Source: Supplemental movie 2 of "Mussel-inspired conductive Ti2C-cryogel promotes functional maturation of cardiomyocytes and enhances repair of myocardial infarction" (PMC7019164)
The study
The authors add flakes of the conductive material Ti2C (an MXene) to a porous dopamine/gelatin/PEGDA cryogel, seed it with heart muscle cells isolated from 1-3 day old Sprague-Dawley rats, and test the resulting cardiac patch in culture and in a rat model of myocardial infarction.

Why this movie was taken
It compares calcium activity in cardiomyocytes cultured for 3 days on different cryogels. Cells are loaded with the calcium indicator Fluo-4 AM (green, brighter when calcium rises) and filmed live by fluorescence microscopy. The paper's groups are Ti2C-free cryogel and cryogels with 2, 4 or 8 mg/ml Ti2C (Ti2C-2, Ti2C-4, Ti2C-8). One field fills the screen at a time, and the clips appear to follow one another; the last is labelled Ti2C-8-cryogel. The first frame shows only a "2", so its group is unsure. The scale bar reads 100 pixels, not micrometres. No clock is printed, and the frame interval and real-time duration are not known.

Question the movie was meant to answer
What calcium activity do the cardiomyocytes show on each cryogel, and how does it compare between cryogels and between places within one field?

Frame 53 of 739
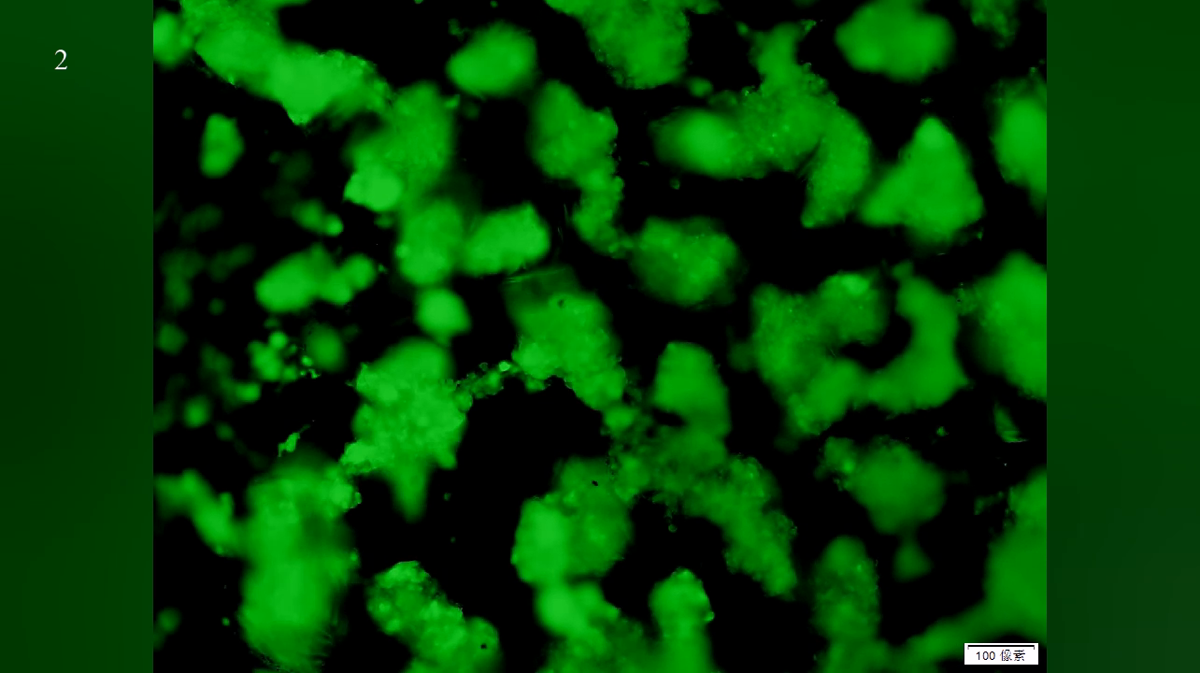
Neonatal rat heart muscle cells, three days after seeding, have gathered into thick, multicellular clumps in the cryogel. Some clumps merge into branching masses, and a thin chain of small cells or fragments bridges two of them, while others sit apart across dark gaps, probably pores or unlabelled gel. Neonatal cardiomyocytes can fire spontaneously: depolarisation opens L-type calcium channels, the entering calcium triggers further release through ryanodine receptors, and the rise drives contraction. SERCA and the sodium-calcium exchanger then clear it. Gap junctions can pass excitation between touching cells, so a connected clump may flash as one unit, whereas separated clumps need a cellular bridge or, as the authors' design supposes, help from a conductive scaffold.

Fluo-4 reports that calcium cycle, and the movie will test whether clumps flash, how regularly, and whether they do so together. Nearly all the clumps fluoresce now, consistent with esterase-active cells that have taken up and retained dye. Differences between clumps cannot yet be read as calcium differences, because thickness, focus and loading also set brightness, and non-muscle heart cells could load too. One frame cannot distinguish rest from a transient. The lone "2" is probably the subscript of a title not yet fully drawn, so it does not identify the group.

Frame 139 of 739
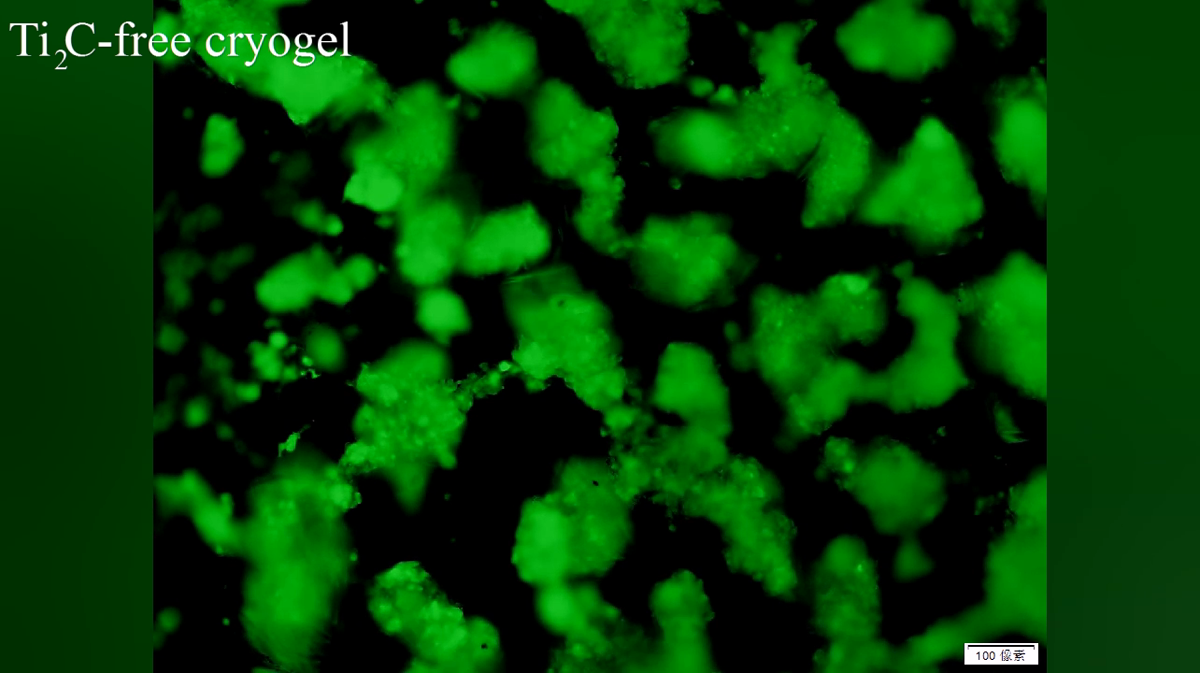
One group of muscle clumps on this Ti2C-free cryogel fires repeated calcium transients together. Fluo-4 is high at about frames 55-61, 77-81, 89-91, 109-113 and 131-137, by up to 40% above rest, in the central clump, the clump beside it, the tapering clump that a narrow cellular strand links to that neighbour, and the clump above it. The intervals are mostly 20 to 24 frames. Each fall fits SERCA and the sodium-calcium exchanger clearing calcium. The central clump stays high across the beats at 77-81 and 89-91, so its beats can fuse or one fall was missed.

A small bright clump nearby varies by only about 1%, so this is not the whole field brightening, and most other clumps stay nearly steady. The top-right clump brightens once, by about 9%, with the beat at 105-113. Shared firing along the strand fits gap-junction coupling. Many images repeat for several frames, up to about 16, so no clump can be said to fire first and beats could be missed.

The large lower-left clump dims in steps, and tissue at the lower edge dims and shifts abruptly at 131. Those one-way steps are not beats; movement or focus could explain them, so contraction is not established.

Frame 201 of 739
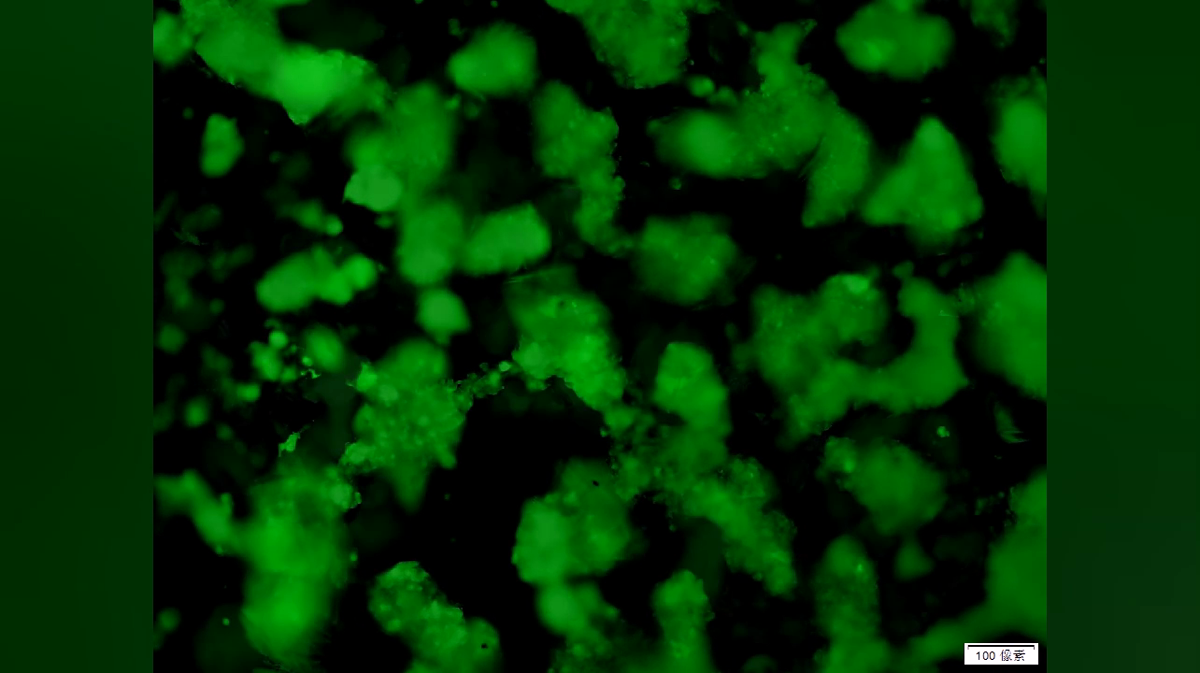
The same linked muscle clumps on the Ti2C-free cryogel fire two more calcium transients. Fluo-4 is up at frames 153-157 and again at 177-183 in the tapering clump, along its cellular strand, in the clump at the strand's other end and in the central clump, and it is back near rest by 159 and 185. The beats are about 24 frames apart, in line with the earlier spacing, so this group paces itself fairly regularly: calcium entry and sarcoplasmic reticulum release, then reuptake and extrusion. The small bright clump nearby barely changes.

A clump toward the left side, steady until now, brightens by about 30% at 181 with the second beat and fades back by 191. One coincident flash suggests that excitation occasionally reaches it, or that it fired by chance. Brightening together along the strand fits gap-junction spread, but a shared slow pacemaker is not excluded, and repeated images hide the order of firing.

The dimming at frame 201 is not calcium clearance: every clump fades, steady ones included, while faint shapes fill the gaps, as expected from a dissolve into the next clip.

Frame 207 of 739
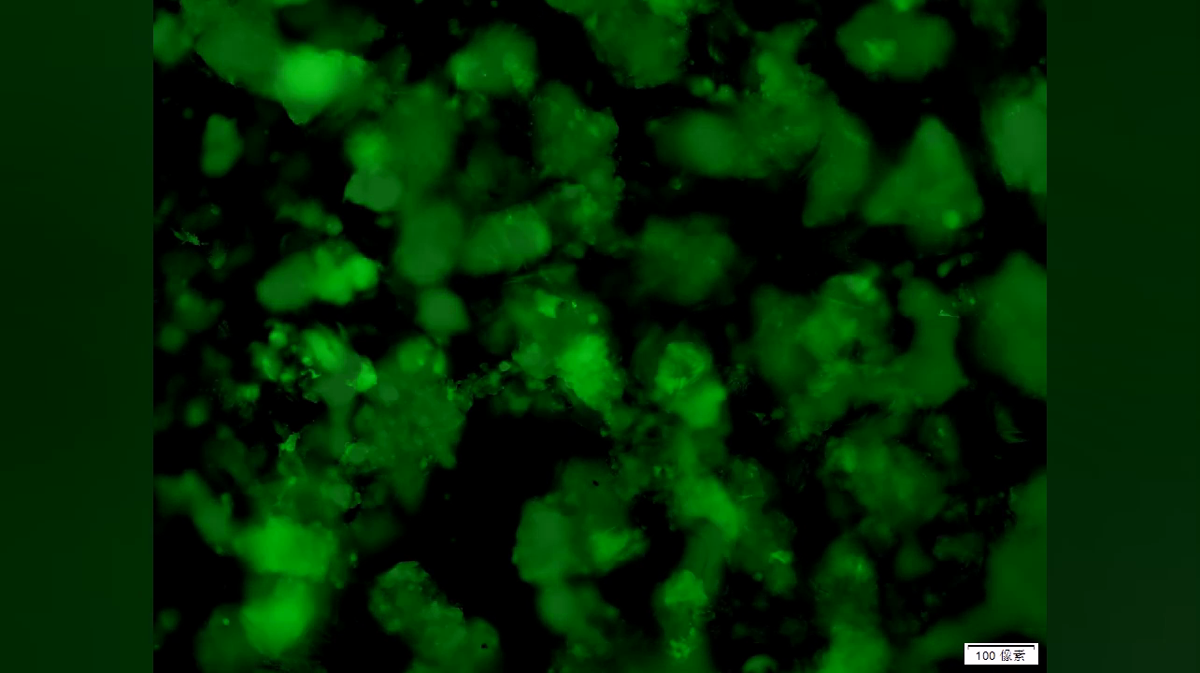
Few calcium events can be read from the muscle cells here, because two different fields are mixed as the movie dissolves from the Ti2C-free cryogel to the next clip. The control clumps, including those that cycled calcium earlier, all fade together and keep their outlines. Calcium clearance would instead follow each clump's own beat. The apparent flashes within the central and lower-left clumps are not calcium release either: they emerge steadily alongside new outlines that cross old clump borders and fill the gaps, so they are probably cells of the incoming field showing through. One exception is an incoming stalked clump toward the left, whose upper part brightens at 207 by more than the dissolve explains, so it is probably firing already.

The control therefore ends with about seven transients, roughly 20 to 24 frames apart, confined largely to one linked group of clumps. The incoming cells also carry Fluo-4, but their arrangement cannot be judged until the mix clears. Their group is not labelled here; Ti2C-2 would be next if the clips run by dose.

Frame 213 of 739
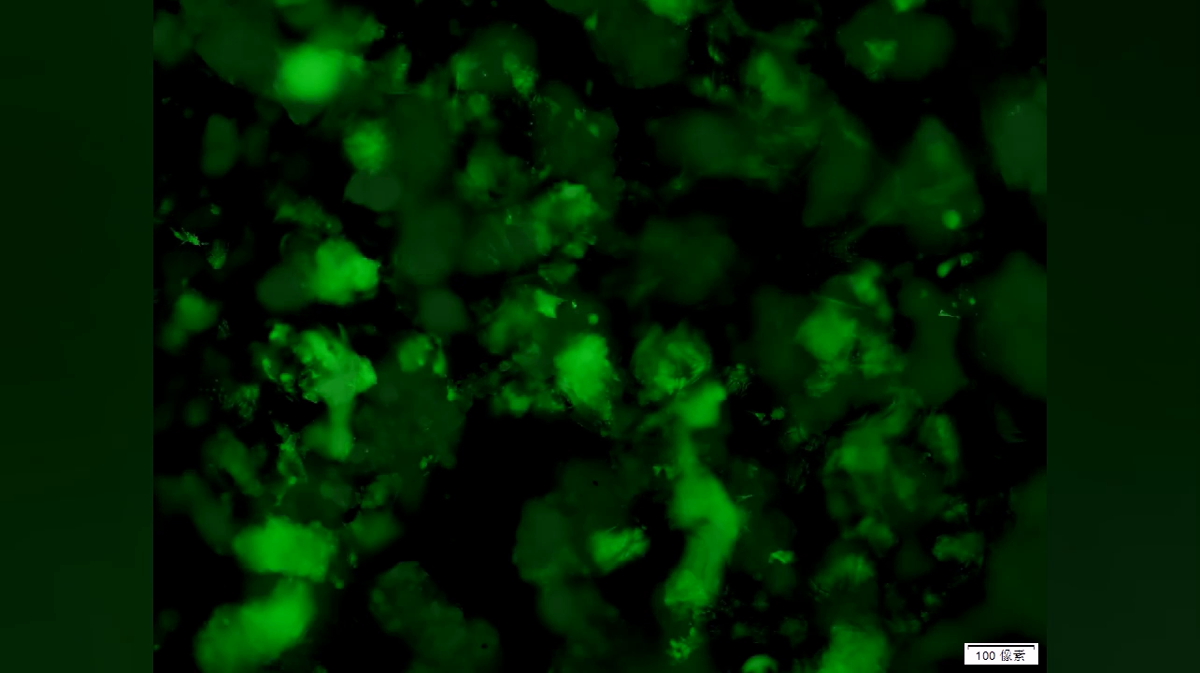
The incoming heart cells now dominate the mix, and almost no calcium change can be separated from the dissolve. All the control clumps keep dimming together while the new cells brighten together; a calcium transient would rise and fall in particular clumps. The upper part of the stalked clump toward the left is the probable exception: its extra brightness has gone by about 211, as clearance after a brief transient would produce. The bright patches inside the old central and lower-left clumps now stand out with their own borders, which strengthens the earlier reading that they belong to the next field and were not calcium release.

The new cells have gathered into compact clumps, a winding column that looks continuous, and many small scattered clusters. If the column is muscle joined by gap junctions, it could carry excitation along its length, whereas the isolated clusters would probably have to pace themselves or be coupled some other way. Their brightness still cannot be read as higher calcium, since dye loading, thickness and the unfinished mix all contribute, and the cryogel group remains unlabelled.

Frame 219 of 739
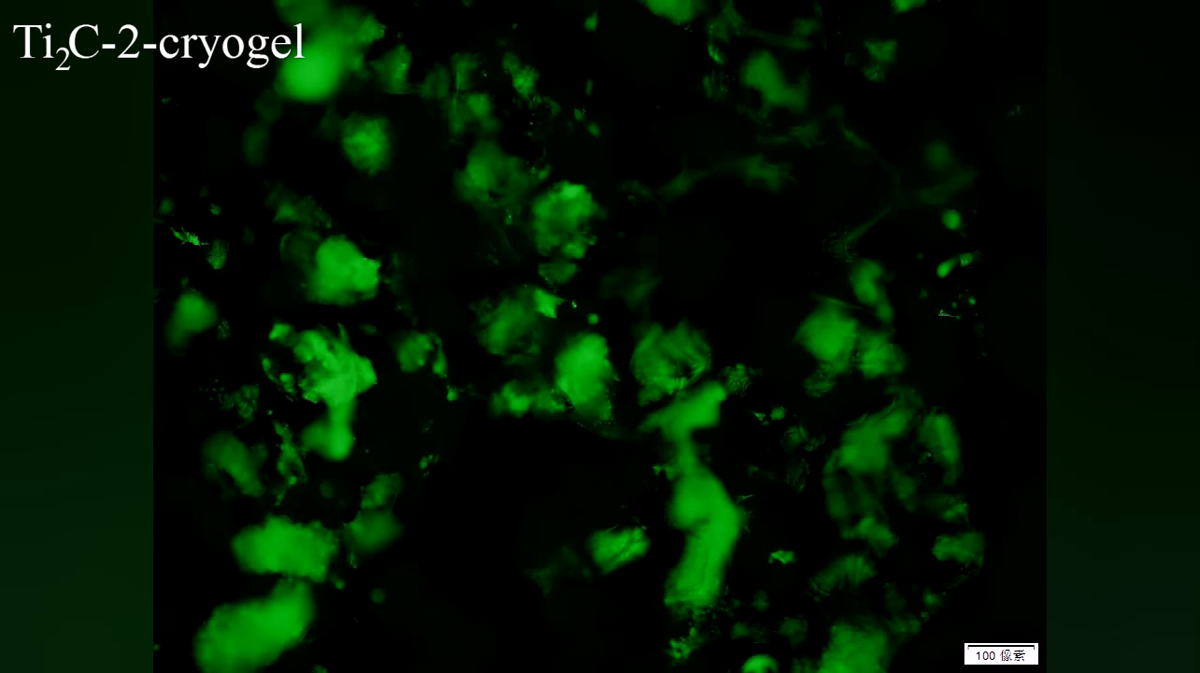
The heart muscle cells on the Ti2C-2 cryogel (2 mg/ml Ti2C) can now be seen almost alone, and they show no separable calcium transient yet. The title confirms the earlier guess about their group. The last control clumps fade away while the new cells gain contrast together and keep their outlines, so this is still the dissolve finishing, not release or clearance of calcium.

The winding column remains continuous through a narrow neck without the control cells behind it, which supports its being one connected tissue that could conduct through gap junctions. Faint, thin branching strands also emerge between otherwise dark gaps, probably cells stretched along pore walls, though whether they are muscle or fibroblasts is unknown. Most other clumps look separate in this focal plane, but links could lie above or below it. The clumps' steady Fluo-4 glow now offers a baseline for judging any flashes; it is not evidence that Ti2C raised calcium.

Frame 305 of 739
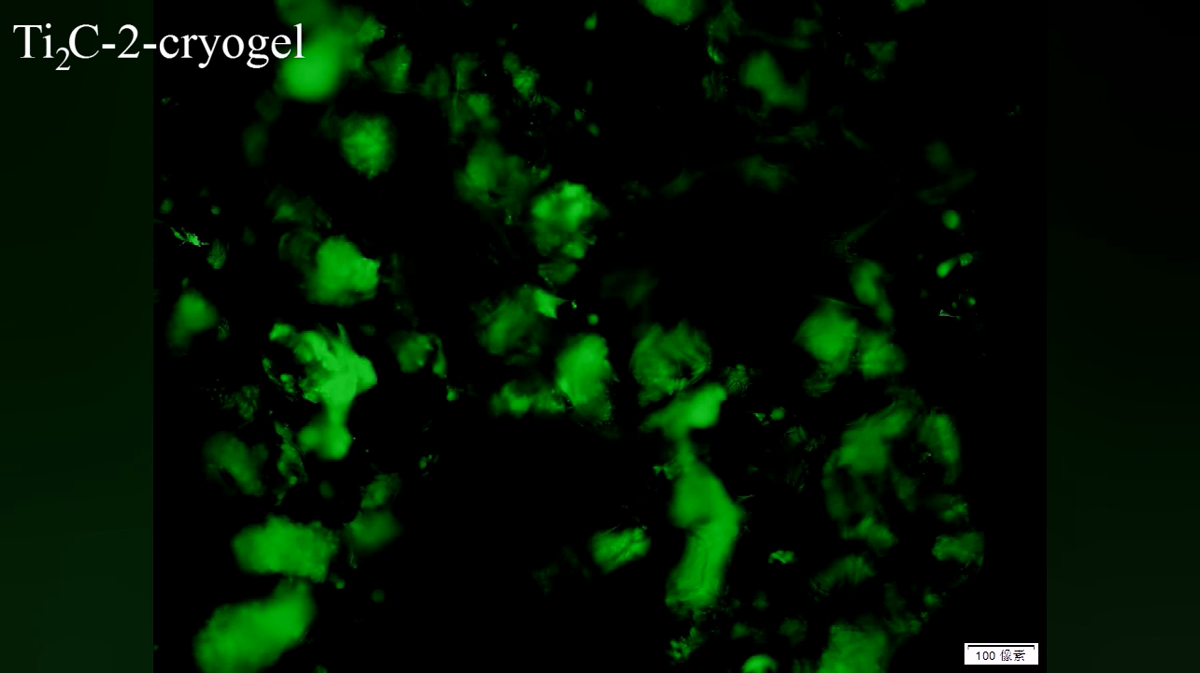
The muscle clumps on Ti2C-2 fire local calcium transients, each on its own schedule, with no field-wide flash. The upper part of the stalked clump pulses fastest, about every 8 frames (225, 233, 247, 255, 263, 273, 289, 297, 305 among others), its edge cells brightening by half or more. A group of cells beside it toward the left edge fires once, from 235 to 241, rising by about 80% and recovering by about 255. The rounded clump above the centre fires at 279-283 and again at 305, by roughly a third. The upper part of the winding column fires at 289 and 299-303, and a small angular cell between them at 295-297. The rise and slower decay fit sarcoplasmic reticulum release followed by SERCA and exchanger clearance.

These sites take turns rather than coincide, and the compact clump left of the rounded one barely changes. Each probably has its own pacemaker, with weak or no coupling across the gaps. The lower column stays steady while its upper part fires, so excitation does not visibly travel along this continuous tissue; the lower part may be non-muscle, uncoupled or refractory.

The thin branching strands dim gradually while most clumps hold their signal. This is too slow and one-way for a beat; bleaching, dye loss or focus drift is likely.

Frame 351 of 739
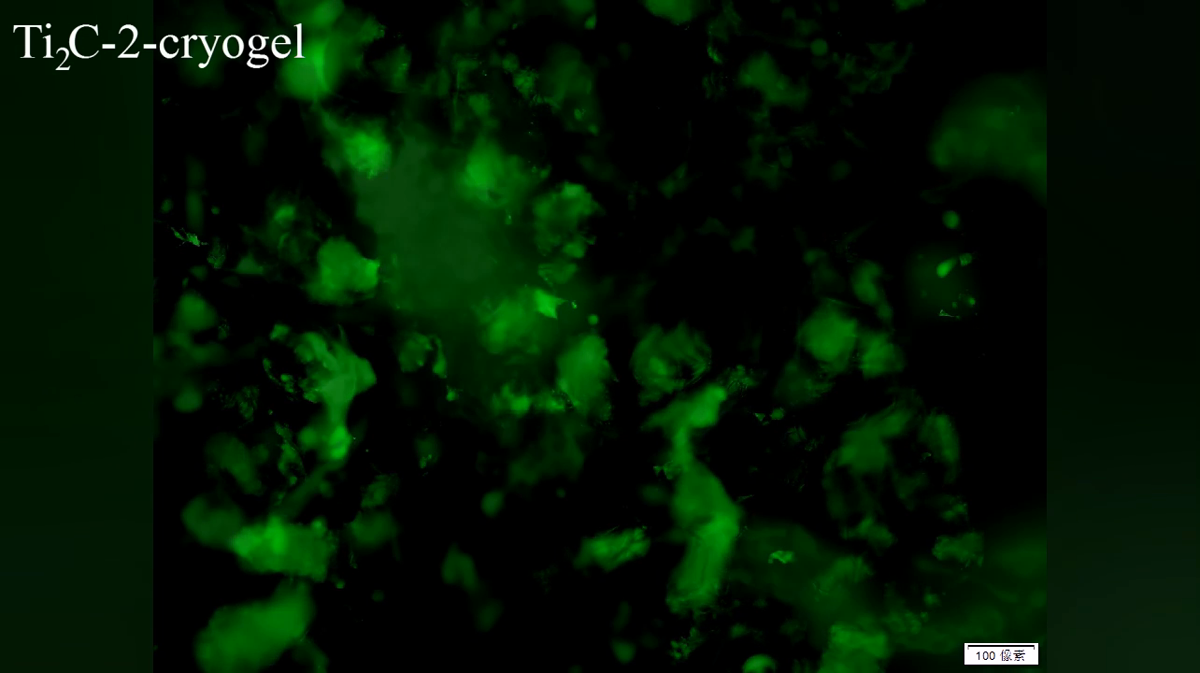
The muscle clumps on Ti2C-2 keep firing separately until their clip ends. The rounded clump above the centre recovers from its 305 transient by about 315 and fires again at 321-325, falling by about 333. The upper part of the winding column fires at 317, 331 and 341, and the small angular cell between them at 317-319 and 331-335. The upper stalked clump goes on pulsing, at 313-315, 329, 337 and 341. The lower column and the compact left-hand clump remain near rest.

The column and the angular cell peak close together at 317 and 331, but the rounded clump fires between those beats. Partial coupling or chance could explain the match. The rounded clump's intervals (26, then 16 frames) and the column's (10 to 16) differ and vary, as expected from several weakly coupled pacemakers.

The broad glow that fills the gap among the upper-left clumps by frame 351 is not a calcium wave or leaked dye. It appears from about 343 with other new shapes across the field while the old clumps fade together, so the next clip is dissolving in. The glow is probably a thick, out-of-focus cell mass there, perhaps on Ti2C-4 if the dose order holds.

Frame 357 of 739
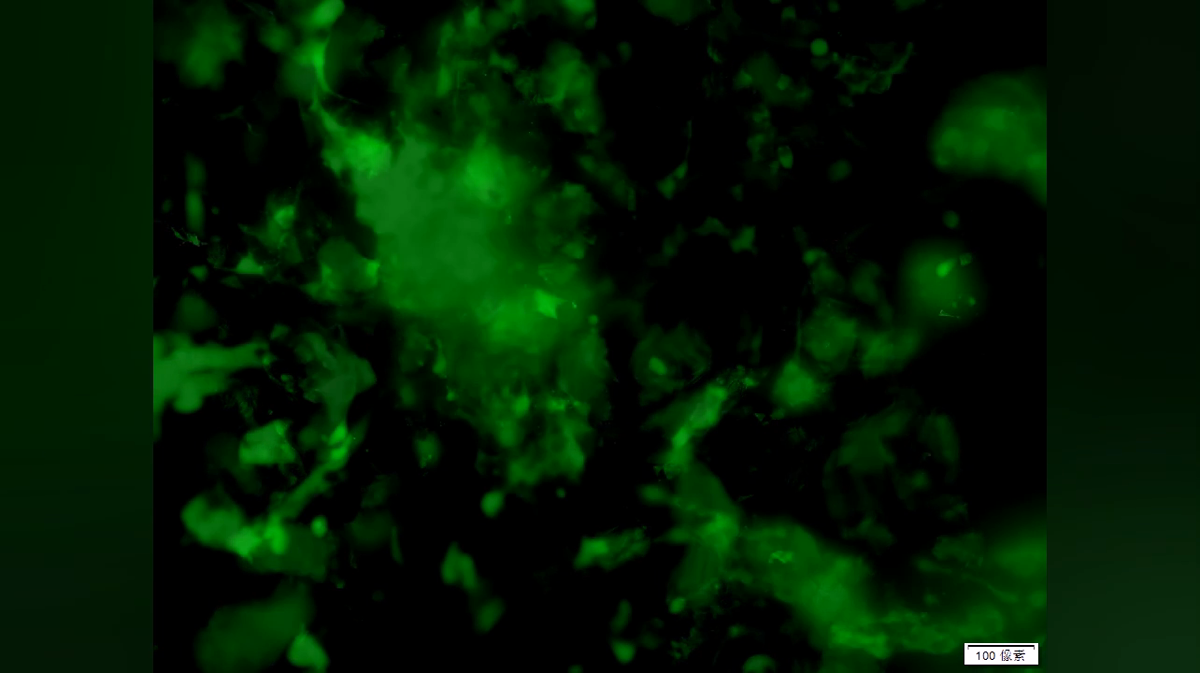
The incoming heart cells fire a calcium transient while the movie is still dissolving from Ti2C-2. At frame 353 Fluo-4 jumps in the lower extension of the thick central mass and begins to rise in a rounded clump across the gap; by 355 the branching mass at the left edge more than doubles for its share of the mix. The curved clump at the right edge and several small clumps only follow the dissolve, so an uneven transition would not explain this pattern. Release in selected tissue does: excitation opens L-type channels and the sarcoplasmic reticulum empties. The central tissue is up one sampled image before the left edge, so excitation may start there, though the mix makes that order provisional.

The Ti2C-2 clumps and winding column fade together in place, unlike clearance after separate beats. The broad central glow gains a lobed border and internal texture, which supports its being a thick cell mass. A broad band also emerges behind the base of the column, but the two belong to different fields and are not joined tissue.

The new cells seem to form larger continuous masses, which could give gap junctions longer paths, though field choice and depth also matter. Their cryogel is unlabelled; Ti2C-4 remains a guess.

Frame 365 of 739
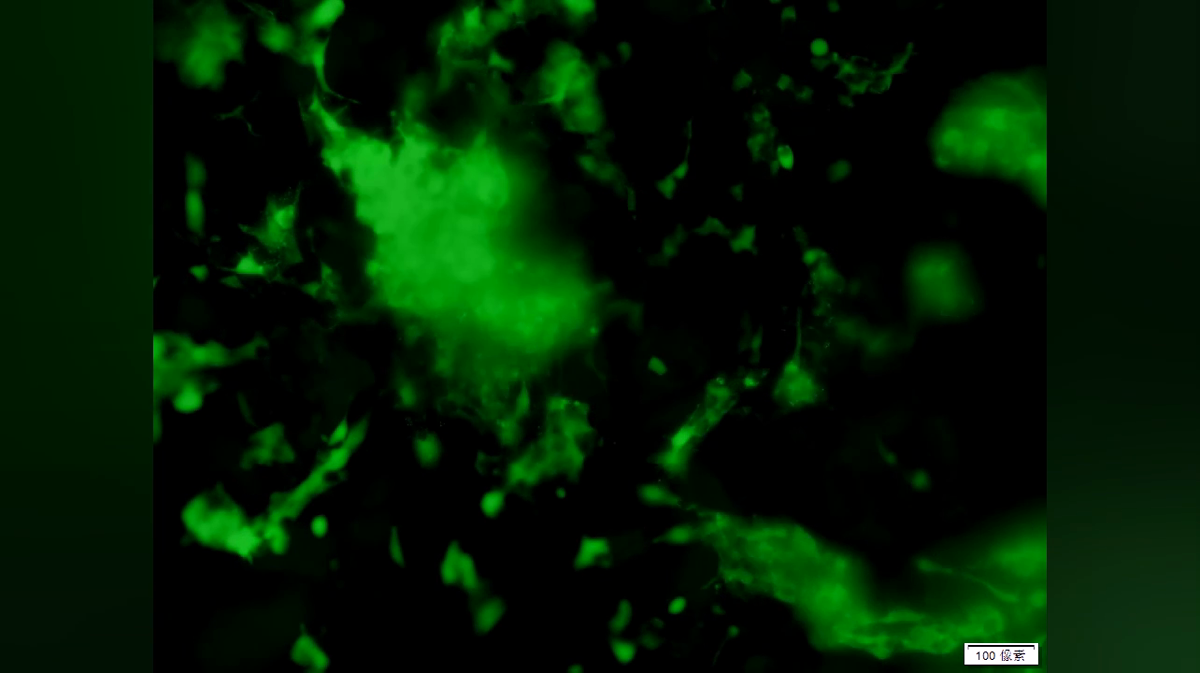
The incoming muscle tissue recovers from its transient as the dissolve ends. The left-edge mass falls from about two and a half times its resting Fluo-4 signal to baseline by 363-365, the rounded clump is back by about 363, and the lower extension of the central mass by about 361. This clearance by SERCA and the exchanger runs against the dissolve, which is still brightening the field, so the left-edge mass narrowing is calcium falling rather than only Ti2C-2 cells disappearing. The left edge recovers latest. The central mass, the curved clump and the broad band at the right edge brighten mainly with the dissolve.

The central mass holds together as one multilayered tissue, with cell-sized texture and tapering extensions at its border. If it is mostly muscle, gap junctions could let it fire as a unit. Around it lie small, separate clusters and spindle-shaped cells, possibly fibroblasts or spreading myocytes. The new group remains unlabelled.

